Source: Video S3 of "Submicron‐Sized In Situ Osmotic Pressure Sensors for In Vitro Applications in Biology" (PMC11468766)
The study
The authors make liposomes loaded with two fluorescent dyes, a FRET donor (ATTO 488) and acceptor (ATTO 542), as osmotic pressure sensors. External osmotic pressure alters liposome volume, and so dye concentration and FRET. They test these sensors in cell culture.

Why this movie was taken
It belongs to a set (bright field, donor, FRET channel, FRET ratio, osmotic pressure) filmed while the liquid on live mouse MC3T3-E1 pre-osteoblasts in a glass-bottomed dish was exchanged. Liquids were culture medium with 10% artificial serum (MEM α-10% ASP) or the same with extra 0.3% NaCl, each with or without PEGylated sensors (Lip-PEG10-DA-0.05, 125 µg/mL). Only the FRET channel is shown, in yellow: sensitized acceptor emission (excitation 458 nm, detection 571–700 nm). Cells carry no stated label for this channel. Single-panel confocal time-lapse, 10× water objective, 21 s between images, about 24 min in total; no printed clock or scale bar. Liquid is removed and added during recording.

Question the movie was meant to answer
How does the FRET-channel signal around the cells behave over time as the liquids are exchanged?

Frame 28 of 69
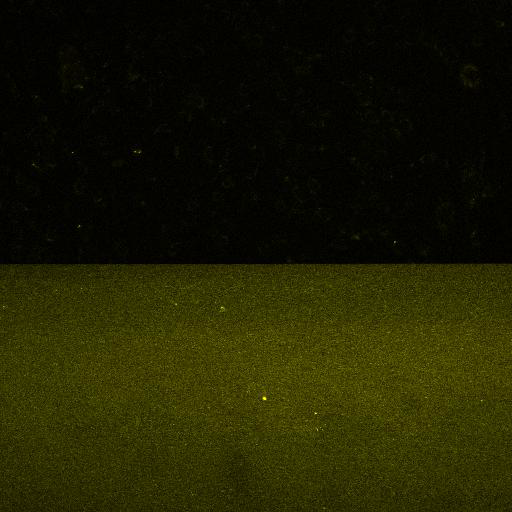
The system is a layer of living MC3T3-E1 pre-osteoblasts bathed in medium that can carry liposome osmometers. Each liposome's membrane passes water far more readily than salt, so extra NaCl outside should draw water out, shrink the vesicle and crowd the donor and acceptor dyes, raising FRET. The cells face the same gradient and would also be expected to lose water at first. The experiment swaps normal and saltier media, with or without sensors, to follow the signal around the cells. This single channel rises with sensor number as well as with FRET efficiency, so brightness alone cannot give osmotic pressure.

Here the sensor content of the bath is changing within one scan. By the paper's schedule, sensor-free saltier medium has just been removed and sensors in normal medium are being added. The early part of the field is nearly dark, with only faint cell-sized patches and a few puncta. They were already there while the bath held no sensors, so they are probably autofluorescent cells and debris. Beyond a straight edge, diffuse sensitized emission fills the medium; that edge is the scan line reached as the liquid arrived, not a boundary between cells. The haze is unevenly bright, consistent with incomplete mixing, and hides most cells. Its brightest fixed speck also predates the sensors, so it is not a liposome cluster.

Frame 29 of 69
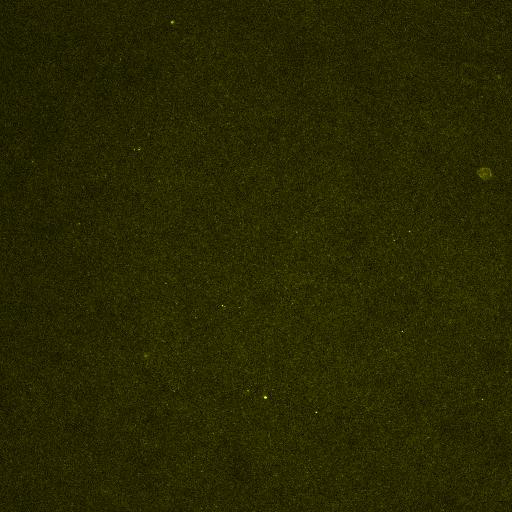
The sensor-bearing medium now bathes the whole cell layer: diffuse sensitized emission fills the part of the field that was dark one scan ago. The haze is more even but about a third dimmer than the brightest stream just after the liquid entered. Liposomes this large would diffuse only tens of micrometres in 21 s, so flow probably did the mixing. The companion donor channel dims in the same proportion, so the dimming mostly reflects dilution of a locally rich stream rather than a loss of FRET.

Several puncta, including the brightest, kept their places through the exchange. They were there before any sensor and the brightest gained no clear signal from it, so they are probably autofluorescent material on cells or glass. A cell-sized bright body has appeared where none was visible before. In the companion bright field it is a round, granular body newly lying against an attached cell, so it was probably carried in by the liquid as a damaged cell or debris. It is about twice as bright as its surroundings, but this frame alone cannot say whether sensors or autofluorescence light it.

The attached cells do not stand out here, so there is no sign of widespread uptake. In bright field they have turned pale and their outlines soft, as might follow from water entering cells that leave saltier medium, though a small focal shift could contribute.

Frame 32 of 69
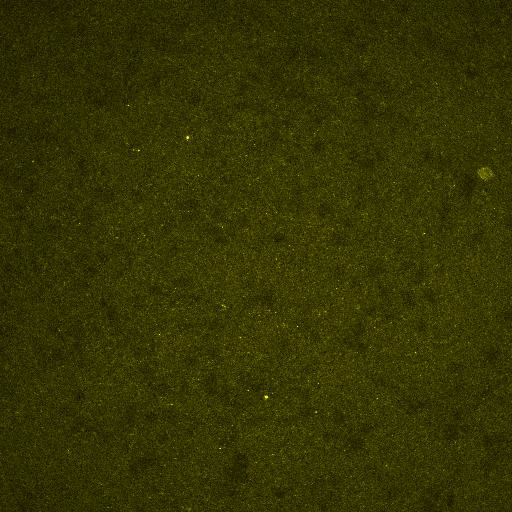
The sensor bath is settling after the exchange, and the pre-osteoblasts now show up mainly by excluding liposomes. Over about a minute the extracellular haze brightens by about a third while cell-sized dark patches emerge in it, more numerous by the end. Intact membranes probably keep the sensors outside, so each cell displaces glowing medium, the principle of fluorescence-exclusion volume measurement (PMC8798040); there is still no sign of widespread uptake.

The shadows deepen from about 6% to 15% below their surroundings, which a brighter bath alone would not do. In the companion bright field the attached cells regain outlines that are fuller and rounder than in the saltier medium. Cells swelling up into the imaged layer is therefore a likely cause, although a focal drift could contribute.

The flow that mixed the bath is slowing: one bright cluster travels across the layer in the same general direction, with shorter steps between scans, while the bright cell-sized body stays put and is therefore probably resting on the layer rather than floating.

The brightening most likely reflects more sensor reaching the imaged layer as mixing continues. The companion donor channel rises in step, which shrinking liposomes would not produce.

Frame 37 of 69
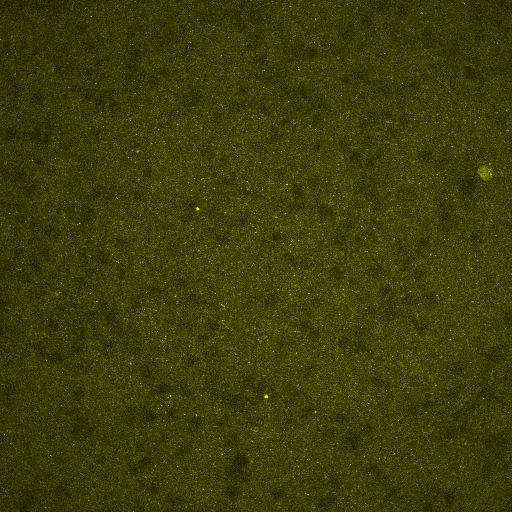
The sensor bath is approaching a steady level around the pre-osteoblasts, and the cells still keep the liposomes out. Over about 105 s the extracellular emission rises by about 18%, mostly in the first minute, and then nearly levels off. The cell-sized dark patches stay in place and deepen a little further, to about 19% below their surroundings, then stop changing. In the companion bright field, cells that were thin and dark-edged in the saltier medium are now plump with pale interiors, so the deeper shadows fit cells that have taken up water and now occupy more of the imaged layer. In other adherent cells most osmotic volume change falls within the first minute (PMC8649806); the change here also includes the time the bath took to mix.

The travelling cluster keeps moving in nearly the same direction with only slightly shorter steps. A slow drift thus persists, probably residual circulation or convection, and may still be carrying sensors into the imaged layer. The fixed punctum stays sharp, which makes a large focal shift less likely. Donor emission rises by the same fraction, so the slow rise fits more sensor in the layer better than a vesicle response. The bright cell-sized body remains in place at about twice the level of the bath, with no sign of loading beyond it.

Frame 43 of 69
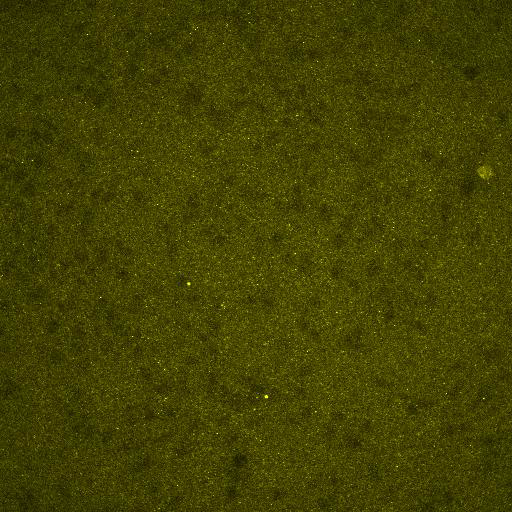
The bath has reached a near-steady state: over about 126 s the extracellular sensitized emission rises only about 7%, and no new front enters. A further liquid exchange, or a large osmotic step, is therefore unlikely in this interval. Donor emission creeps up equally, so sensor number is probably still rising slightly while the liposomes stay at their equilibrium volume. This channel alone cannot say at which osmotic pressure; by the schedule the bath is normal medium.

The travelling cluster now moves in mostly equal steps in a constant direction, so the drift is no longer clearly slowing. Flow left over from pipetting should fade, so something is probably sustaining it, such as thermal convection or evaporation.

The clearest dark patches keep their places and depth, so the pre-osteoblasts remain attached, still exclude the sensors and show no volume recovery large enough to detect; fainter ones flicker with noise. The brightest fixed punctum does not grow and no new stationary ones clearly build up, in keeping with PEG's known reduction of adhesion. The bright cell-sized body does not brighten and stands out slightly less from the bath, which argues against continued sensor uptake there.

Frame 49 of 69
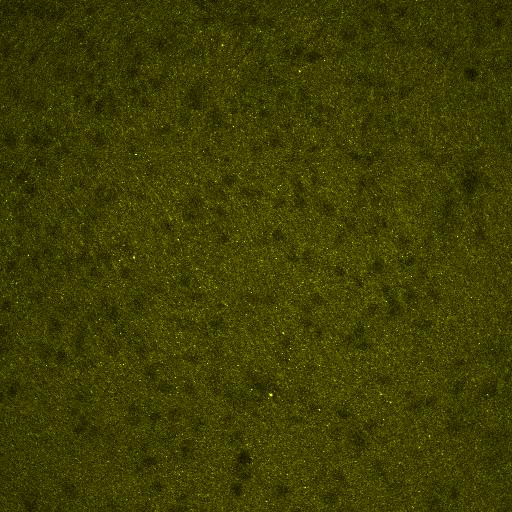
The sensor bath is being drawn off the cells, ending the near-steady phase; the paper's schedule places liquid removal here. The bright cell-sized body shifts slightly in one scan and is gone in the next, along with a drop in extracellular sensitized emission and faint scan-aligned bands. It was therefore only loosely held, probably a damaged cell or debris swept away, and the companion bright field shows the attached cell beneath it left behind. The steadily drifting cluster is lost too, and other bright clusters appear briefly in new places, as expected if the flow was renewed. The whole field also shifts slightly late in the interval, probably because the dish was nudged.

The bath never goes dark, so a film of sensor medium still covers the cells; interference fringes in the donor channel, also seen when the previous liquid was removed, support a thinned layer. After a brief brightening and then a drop, emission ends about 6% below its plateau. Donor emission does not fall clearly, but stray light in that channel prevents reading a FRET change from this.

The pre-osteoblast shadows become clearer and keep their places on the cells, so most cells remain attached and exclude sensors. Less glowing liquid above them probably sharpens the contrast; a small focal shift may contribute, since the fixed punctum fades slightly.

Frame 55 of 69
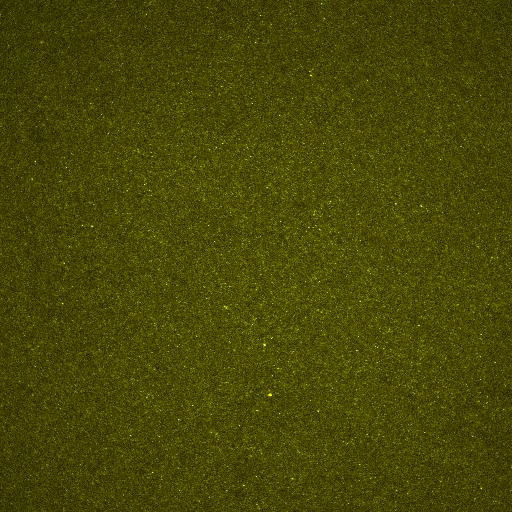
Saltier sensor-bearing medium now replaces the liquid that was drawn off, and both liposomes and cells appear to lose water. The bath brightens abruptly partway through one scan. In the next scan a bright, streaky inflow gives way to dimmer medium, and then emission climbs and evens out over about a minute.

Across the arriving front sensitized emission rises by over a third while the companion donor channel falls. More sensor would raise both, so this opposite change points to higher FRET in shrunken liposomes, as the schedule's extra 0.3% NaCl predicts. The later climb is different: donor and acceptor emission rise together, so it mainly reflects sensors mixing into the imaged layer.

The pre-osteoblast shadows remain visible just after the inflow begins, but almost all are lost in the following scan. In the companion bright field the cells are still attached at that moment but have become smaller, darker and crinkled. Osmotic shrinkage, which left thinner cells displacing less glowing medium, is therefore the likeliest cause; more haze from the deeper liquid may add to it. In other adherent cells most such volume change also falls within the first minute (PMC8649806). The fixed punctum stays put and sharp, so a large focal shift is unlikely, and neither mass detachment nor sensor entry is needed.

A bright cluster drifts in fairly similar steps as the inflow settles.

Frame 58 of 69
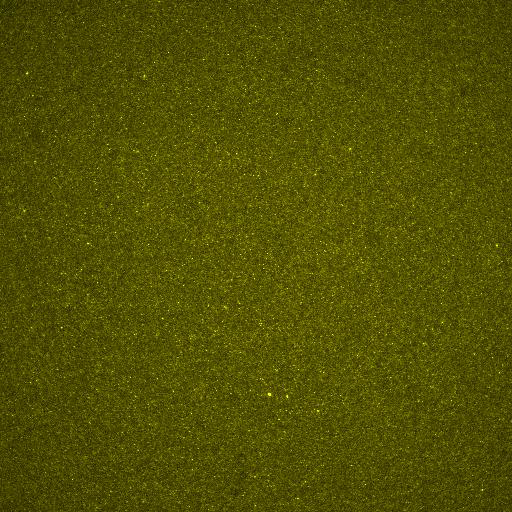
The bath is still mixing after the saltier addition, and its circulation is reorganising rather than simply dying away. At first, bright clusters on opposite sides of the layer move apart, fastest on the side where liquid drifts outward. Over about a minute this spreading slows while a shared drift at right angles to it strengthens, so the cluster near the fixed punctum curves with little loss of speed. The spreading is probably leftover inflow. The common drift may be slower circulation, such as convection, re-establishing itself.

Extracellular sensitized emission rises about 13%, and the dim margin of the field fills in. The companion donor channel rises by nearly the same fraction, so this is continued sensor delivery into the imaged layer rather than further liposome shrinkage.

Pre-osteoblast shadows do not clearly return. The companion bright field shows the cells still attached with dark, compact outlines, so they remain shrunken rather than recovering volume over this minute, and they still displace little of the glowing medium. The brightest punctum and a fainter one stay in place; both were present before sensors were added and neither brightens clearly, so they give no evidence of bound liposomes.

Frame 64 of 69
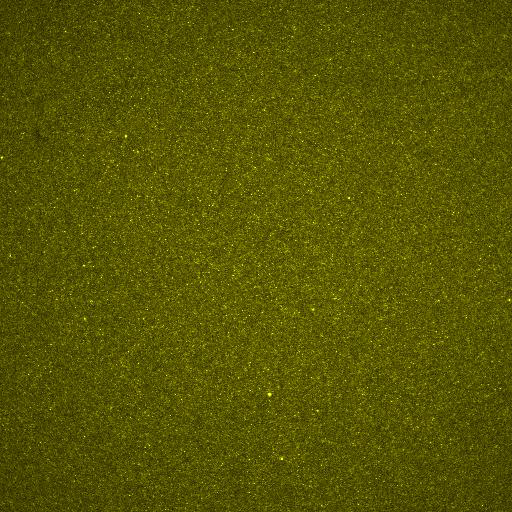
The sensor bath is approaching a second near-steady state: over about 126 s the extracellular sensitized emission creeps up only about 6% and no new front enters. Donor emission creeps up by the same fraction, so the last of the rise is still sensor arriving in the imaged layer, and the liposomes are probably already at their smaller equilibrium volume in the saltier medium.

The shared drift now dominates and persists, supporting the idea of sustained circulation, though clusters near opposite margins still part slightly. The cluster beside the fixed punctum slows early, then advances in nearly equal steps. Another cluster not far away, appearing later, moves more than twice as fast. The slow one may lie nearer the cells, where liquid is retarded by the surface, while the fast one floats higher within the thick optical section.

The fixed puncta hold their places without evident growth and no new ones build up, so liposomes are not visibly accumulating. One or two very faint stationary shadows probably mark attached pre-osteoblasts. The companion bright field shows the rest of the layer still attached and compact, with no visible volume recovery; survival is not tested.

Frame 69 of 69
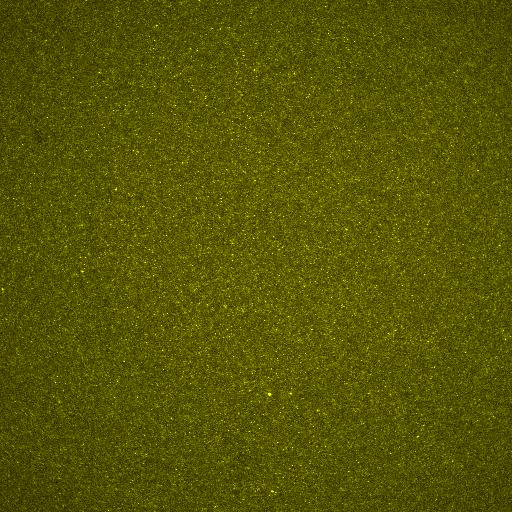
The sensor bath holds a second plateau to the end of the recording: over about 105 s the extracellular sensitized emission changes no more than scan-to-scan noise, and no front enters. Donor emission is flat as well, so sensor number and FRET are both steady and the liposomes are probably at equilibrium volume in the saltier medium.

The circulation has not decayed. Clusters share one direction but differ greatly in speed: one creeps, others advance in nearly equal steps, and another covers more than twice their distance before passing beside the fixed punctum. This strengthens the idea that the optical section spans liquid layers at different heights, with sustained flow, perhaps convection, slowest near the cells and glass.

The brightest punctum and a fainter one stay put without growing; both predate the sensors and are probably autofluorescent material. One cell-sized shadow persists at the same place, probably an attached pre-osteoblast thick enough to keep excluding sensors from the imaged layer. The rest cast almost no shadow, yet the companion bright field shows them attached and still compact, about six minutes after the saltier medium arrived. Cell survival is not tested, and osmotic pressure still needs the calibrated ratio.

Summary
Liposome osmometers pass water faster than salt. Saltier medium should therefore shrink them, crowd donor and acceptor, and raise FRET, while the pre-osteoblasts face the same gradient. Sensor-free exchanges before frame 28 leave this channel nearly dark, with only probable autofluorescence. At about 9.5 min (frame 28) sensors in normal medium arrived within one scan. Sensitized emission then rose by about two thirds from frame 29 and nearly levelled by 12.5–14.5 min, with the donor channel rising in step, so mixing explains it. Cell-sized shadows emerged and deepened as the attached cells became plumper in the companion bright field. From about 15 min (frames 44–50) the liquid was drawn off, leaving a sensor-bearing film; emission dipped about 6% and a loose bright body was swept away. At about 17.5 min (frame 51) saltier sensor medium entered. Emission reached a plateau about 30% brighter by about 22 min and held to 23.8 min (frame 69). Nearly all shadows vanished by about 18 min, as the attached cells became compact and crinkled in bright field. Drifting clusters showed that flow persisted in both plateaus. The main fixed puncta predate the sensors and did not grow.

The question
The extracellular FRET-channel signal follows the exchanges: dark without sensors, abrupt at frame 28, rising through frames 29–43, dipping during removal, jumping at frame 51, briefly diluted at frames 52–53, and holding a higher plateau from about frame 64. Most change comes within about two minutes of each addition. No widespread cellular accumulation is visible. This channel alone cannot separate sensor number from FRET, but the companion donor channel can: between the plateaus sensitized emission rose about 30% while donor emission fell about 19%, so the higher plateau points to higher FRET in liposomes shrunken by salt. The slow climbs after each addition, with both channels rising together, are mainly sensor delivery. The calibrated ratio is still needed for a pressure.

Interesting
1. One faint, ring-like cell-sized patch, visible throughout the sensor-free phase, becomes a dark shadow at the same place in frames 32 and 49. Probably it is one attached, weakly autofluorescent cell that excludes liposomes. Confidence is moderate. Test with a membrane dye and confocal stacks.

2. The bright body came in with the first addition, stayed about twice as bright as the bath, and was lost by frame 45. It is round and granular in bright field and relatively richer in donor emission than the bath. It may be a damaged cell or debris carrying leaked dye, sensors or autofluorescence. Confidence is low. Test with a viability dye and free-dye controls.

3. Cell shadows act as a crude volume readout: about 6% deep on sensor arrival, 19% within about three minutes, and 3% soon after the saltier medium. Bright field shows plump cells before the second addition and shrunken, attached cells after it, so osmotic shrinkage is likeliest, with focus and liquid depth as possible contributors. Confidence is moderate. Test with focus lock, z-stacks and a cytoplasmic volume dye.

4. Adding saltier medium without sensors, earlier in the recording, caused no comparable bright-field change. The sensor-bearing normal medium may therefore have been more dilute than labelled, or the earlier exchange incomplete; this is a guess. Test by measuring the osmolality of every liquid and comparing isotonic exchanges.

